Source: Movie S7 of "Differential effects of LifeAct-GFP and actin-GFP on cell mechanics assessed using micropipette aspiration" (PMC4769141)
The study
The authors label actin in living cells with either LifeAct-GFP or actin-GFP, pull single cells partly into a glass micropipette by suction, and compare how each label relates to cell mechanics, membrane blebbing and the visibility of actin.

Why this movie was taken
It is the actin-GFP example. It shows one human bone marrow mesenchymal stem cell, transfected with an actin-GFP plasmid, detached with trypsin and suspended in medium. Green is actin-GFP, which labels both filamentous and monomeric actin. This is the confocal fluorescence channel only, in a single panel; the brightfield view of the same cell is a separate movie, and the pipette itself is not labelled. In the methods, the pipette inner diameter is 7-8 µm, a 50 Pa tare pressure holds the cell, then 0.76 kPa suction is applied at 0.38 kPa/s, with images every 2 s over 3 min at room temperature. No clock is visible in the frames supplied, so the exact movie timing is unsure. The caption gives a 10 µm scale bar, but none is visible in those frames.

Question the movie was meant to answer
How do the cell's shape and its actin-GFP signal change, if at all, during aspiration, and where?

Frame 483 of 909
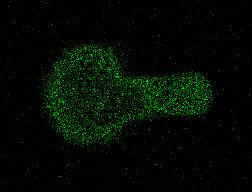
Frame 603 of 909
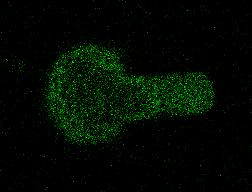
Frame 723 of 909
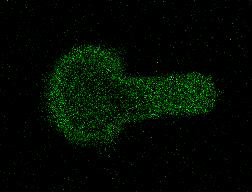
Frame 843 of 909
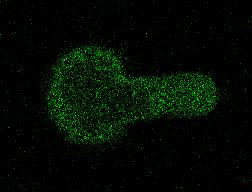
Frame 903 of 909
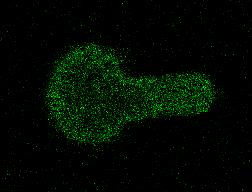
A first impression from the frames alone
A secondary bleb appears only after the first has stalled, and its faint signal may begin earlier than noted. Seen: sparse actin-GFP signal lies just beyond the tip centre in frame 671 and again in 723, 748, 799, 843 and 903, while the main tip is almost still. The notes date it from about 723, and frames 696 and 722 are not clear. The brightfield movie shows a nub there. Inference: local failure with no further rise in suction suggests slow weakening, or a membrane newly supported by cortex detaching a second time. Second detachment would be indirect evidence for a rebuilt cortex that this reporter cannot show. Alternatives are a budding vesicle, a bare-membrane bulge, or cytosol leaking through a small hole. The low signal might mean a small out-of-section volume or restricted entry of reporter.

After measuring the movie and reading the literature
A small second bleb on a slowing bleb
In one stem cell, about 144 seconds into suction, a small, dim second bulge grew from the tip of a first membrane bulge that had almost stopped advancing, although the movie caption says the cell made only one.

No membrane dye, inert marker, z-stack or dye-entry test exists for this cell, and the one cortex test that could be run, a GFP rim at the bleb tip, was negative. The cause of the event is therefore untested. What is seen is this: in 1 of 1 cell, recorded in two channels, a small second bleb grows from the tip of a broad first bleb during suction.

The movie has 91 distinct images, about 2 s apart. GFP just beyond the tip sits at 1.9 ± 0.9, reaches 10.0 at frame 721 (about 144 s) and stays raised in all 19 images from there; 0 of 5,253 background boxes reached 10. Boxes that follow the creeping tip make 721-731 less certain and the rise clear from 741. Brightfield begins to change at the same place at image 72 and shows a rounded, attached, growing nub. The first reader's earlier start fails: frame 671 shows one high image (+4.9 SD), followed by five at -0.3 to +2.1 SD, with nothing sustained in brightfield. "Stalled" is slightly strong, since the main tip still crept.

Ordinary multi-blebbing explains it best. Second blebs occur in 2 of 3 other cells opened: the S2/S3 cell and the S4 cell. The S1 control has none. In S4 a filament label shows cortex building in the first bleb, a dim bleb opening ahead, the old cortex persisting, and a new rim forming. In the present cell a brightfield arc persists across the nub's base, but its contrast had already risen to 108 before the nub and the window includes the nub's edge, so this is weak evidence. A bulge with no prior cortex is not excluded.

The nub stays at about 20-25% of the parent bleb's brightness for 36 s. S4's new bleb, in contrast, filled in about 30 s. Out-of-focus volume, display clipping or restricted entry could each explain this, and nothing here separates them.

The source paper already describes repeated detachment and cortex rebuilding and counts multi-blebbing; Fig. 2B shows faint leading signal in another actin-GFP cell. The nearest other paper opened, PMC4255193, reports one-bleb and multi-bleb cells in the same assay. What is left as new is small: this one cell, captioned a single bleb, makes a second late in the record.

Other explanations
1. Bare-membrane bulge without a prior cortex: about 0.25. For: no rim at the tip. Against: S4 analogue and persistent arc, both indirect. Not excluded.
2. Budding vesicle with closing neck: about 0.05. Low GFP would fit; no release seen before the end.
3. Debris or vesicle arriving from outside: about 0.04. Against: grows in place, contains GFP, stays attached. A free vesicle passes on the other side of the cell (frames 563-603).
4. Rupture with leaking cytosol: about 0.03. Against: sharp round outline, bleb GFP 57-64 throughout. No dye test.
5. Noise, codec or drift: about 0.01 for the late nub in two channels; about 0.8 for the lone 661-671 blip.
For dimness: out-of-section volume and display clipping about 0.6; restricted entry past a cortex remnant about 0.3; neither tested. The first bleb's front read 40-50 units by images 1-6, but early frames also contain aspirated cell body, so this is a weak comparison.

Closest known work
Nearest: PMC4769141 (source; opened): same multi-blebbing, rig and cell type. Left as new: only that this one cell, captioned single-bleb, makes a late second bleb.
PMC4255193 (passages opened): hMSC aspiration at 0.755 kPa gives one bleb or multi-blebbing, with cortex reforming in the bleb; in the passages read, no late dim second bleb in an actin-GFP cell.
PMC4769095 (passages opened): chondrocyte blebs classed as one without retraction, one with retraction or multiple; different cell type.
PMC5709380, PMC12699424 (search openings only): models of membrane-cortex rupture and of new cortex under detached membrane.

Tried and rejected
Onset at frame 671: one image, not followed in GFP or brightfield. GFP lagging brightfield: onsets agree within about ±1-2 images; the end-of-movie step differs by two images, so late pairing is uncertain. Actin rim at the main tip: none found, body rim found by the same measure. Automated brightfield nub area and extents: contaminated by edges elsewhere in the window, not used. S5: not opened, limit reached.

